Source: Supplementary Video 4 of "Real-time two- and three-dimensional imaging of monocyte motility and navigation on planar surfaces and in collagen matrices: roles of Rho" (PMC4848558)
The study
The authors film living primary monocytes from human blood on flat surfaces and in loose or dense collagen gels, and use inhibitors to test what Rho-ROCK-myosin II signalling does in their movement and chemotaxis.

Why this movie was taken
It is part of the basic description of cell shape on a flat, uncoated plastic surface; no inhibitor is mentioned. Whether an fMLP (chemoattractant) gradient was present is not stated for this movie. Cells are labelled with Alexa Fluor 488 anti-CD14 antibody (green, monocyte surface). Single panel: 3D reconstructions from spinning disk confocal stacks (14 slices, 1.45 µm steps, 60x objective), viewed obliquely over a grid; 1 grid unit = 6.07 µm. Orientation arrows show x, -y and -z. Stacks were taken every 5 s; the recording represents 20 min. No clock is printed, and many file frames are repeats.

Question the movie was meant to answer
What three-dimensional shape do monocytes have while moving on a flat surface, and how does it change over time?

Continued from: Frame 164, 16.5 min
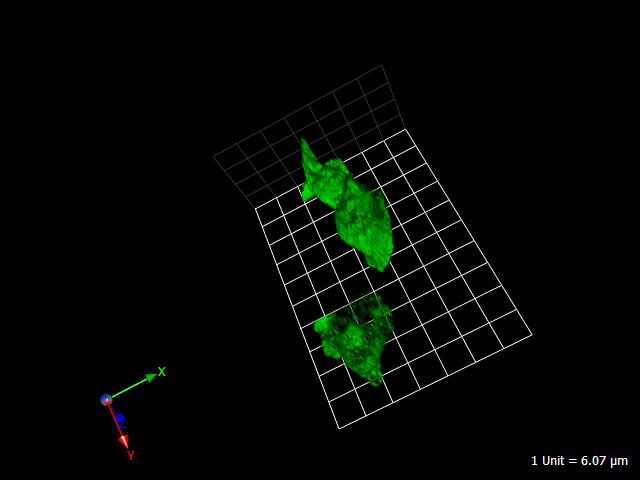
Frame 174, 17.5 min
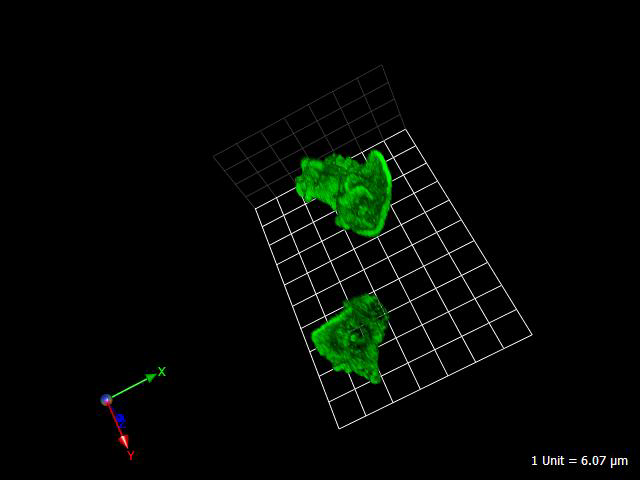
The arm-bearing monocyte commits to a new front and begins to move away from the front cell. A CD14-bright rim first appears along its outer flank. Over the next 40 s the old front-facing tip draws back, by about 5 µm over the plastic, while the flank's edge pushes out about 4 µm, mostly in the last 20 s, and the broken rim joins into an arc roughly 20 µm long. Behind it, a bright fold becomes a curved ridge over the body. The rim is probably an actin-driven lamellipodium with an upturned margin and a second ruffle behind it. The cell's centre moves about 5 µm in this minute, so here protrusion on one side and retraction on the other are coupled and displace the cell, unlike most of its earlier sheet swings.

The fan-bearing cell replaces its spike with a blunt, broad end and has a thin, dim sheet about 4 µm wide on the flank facing away from its spiky processes; its far end still touches the volume boundary.

The front cell merges its flank knob into a continuous sheet that sharpens to a rimmed corner, around a fixed tail. The grid still shows through a central gap, but from above that region is covered by dim, continuous label, supporting a thin lamella.

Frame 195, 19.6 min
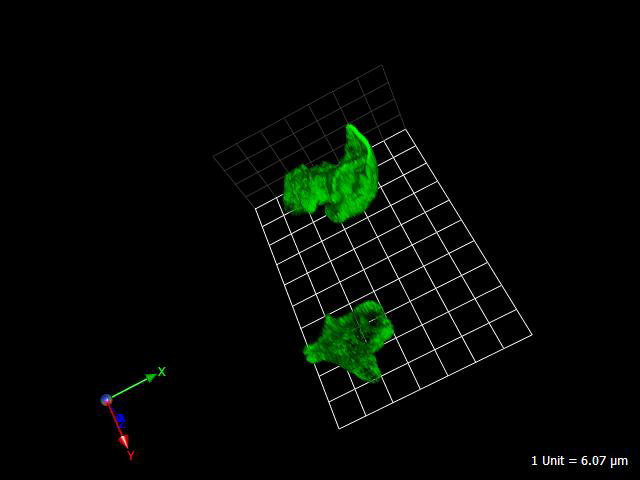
The arm-bearing monocyte now crawls steadily away from the front cell behind a single curved front. Seen from above, the leading tip of its CD14-rimmed crescent advances about 12 µm in two minutes while the old front-facing margin retracts about 11 µm, and the cell's centre moves nearly 10 µm, or 4–5 µm/min. In the oblique view this looks like a rim turning into a tall, pointed blade, because the leading margin is raised well above the plastic. The front-facing corner folds over as a bright flap and is absorbed early, and a small knob at the rear moves only 1–2 µm, probably a lingering attachment. Actin growth along one margin, with actomyosin contraction drawing in the other, would explain this coupled movement; neither is labelled.

The front of the crescent slides alongside the fan-bearing neighbour, the two outlines touching from about 18.2 min, and that neighbour's outer edge shifts several micrometres away too. The front cell's fixed tail argues against stage drift, but neither contact nor pulling is established as a cause.

The front cell draws its rimmed corner into a knob-tipped process, becoming three-armed, and its far end breaks up, then reforms as a rim around a dim, thin area. It alone stays in place, the gap to the arm-bearing cell widening from about 14 to 25 µm.

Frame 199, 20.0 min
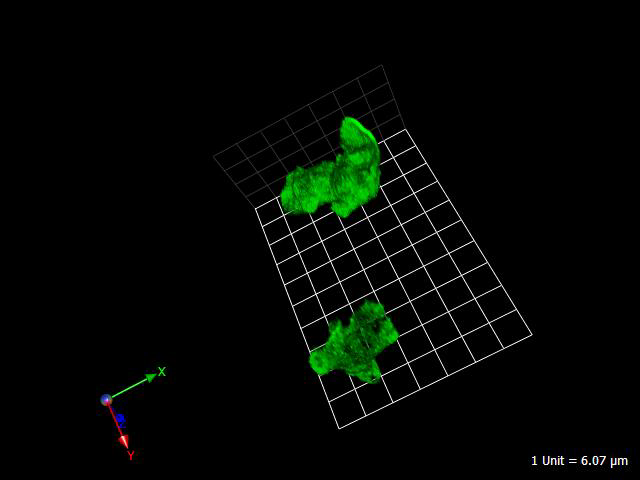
The arm-bearing monocyte keeps crawling away from the front cell, its centre moving about 2 µm in the last 25 s, the same pace as before. In the oblique view its pointed blade opens into a blunt paddle about 7 µm wide; from above the crescent-shaped front is unchanged and simply further on, so the paddle is the raised leading margin tilting or broadening, not a new front. The fold over its body smooths out, while its rear, the old front-facing side, narrows and draws in by about 1 µm, probably through contraction.

The front cell pulls its knob-tipped process in by about 2 µm, and the knob swells into a round end with a dim centre, as expected for surface label around a bulge. A notch deepens beside that process as the opposite far corner extends by 1–2 µm, and its tail still holds. The dim central area is partly covered, as expected where thin membrane shifts or overlaps.

The fan-bearing cell changes little, its outer margin rounding slightly. The recording ends with three neighbours in different states: one crawling behind a lasting front, one that has moved and now lies beside it, and one still reshaping around an attached tail.

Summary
Monocytes on plastic continually raise, swing and lay down broad surface sheets, and two of them also travel. Actin probably extends the sheets, while adhesion and myosin II probably decide which hold; only CD14-labelled membrane was visible. A top-down projection of the same recording separates tilting from growth. In the arm-bearing cell, the spike at 3.0 min is a tilted sheet seen edge-on, the wall at 3.7 min an upright ruffle reaching nearly 20 µm above the plastic, and the oval at 5.2 min the sheet laid down. This cell then switched fronts: toward the front cell at 9.4–10.8 min, sideways at 11.1–12.2 min, and along its outer flank by 17.5 min.

That last front carried it. From 16.5 min its centre moved about 15 µm away from the front cell, at 4–5 µm/min, behind a lasting crescent-shaped margin; its net displacement is about 25 µm. The fan-bearing cell moved about 16 µm, some 10 µm of it between 10.1 and 13.9 min, though its far end was later cropped. The front cell swung leaves and flaps around a tail that stayed within about 3 µm.

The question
These monocytes are tall, asymmetric and sheet-like, with folds, ridges and knobs. A sheet can change form within one or two 20 s steps, the finest interval shown. Thin lamellae near the plastic, such as the early fan and the front cell's sheet after 14.3 min, are dim and only partly rendered. The front cell goes from tapered body to disc to three-armed form.

The movie answers clearly that shape is three-dimensional and rapidly changing. It also relates shape to movement: freely swinging sheets leave the cell in place, whereas a lasting margin on one side with retraction on the other displaces it. Only three cells stay in view, edges are cropped, and surface label cannot show which sheets adhere.

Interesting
First, the front cell's tail holds for 20 min while every other margin is remodelled. A persistent adhesion could block travel despite active protrusion. I am confident of the fixed position, not the cause. Image adhesions by TIRF with labelled paxillin, then block integrins or ROCK and see whether the tail releases.

Second, one sheet can be upright, tilted and flat within 90 s: the arm-bearing cell's footprint rises from about 130 to 290 µm² (3.7–5.2 min) as its wall comes down. Free-standing lamellar sheets are known in neutrophil-like cells (PMC5614560), where Arp2/3 inhibition reduces turning. I am confident of the turning, less of how much growth adds. Measure surface area and volume in faster, isotropic stacks with membrane and F-actin labels, with and without Arp2/3 inhibition.

Third, the arm-bearing cell withdrew after about two minutes of overlap with the front cell and later crawled away, while it repeatedly touched the fan-bearing cell, at first about 2 µm away, and stayed beside it. Overlap of lamellae triggers repulsion in fly hemocytes (PMC4398973). Confidence is low here, with one pair, projected contacts, several minutes' delay and an unknown gradient. Compare many paired and isolated cells without fMLP, and test adhesion-blocking antibodies.

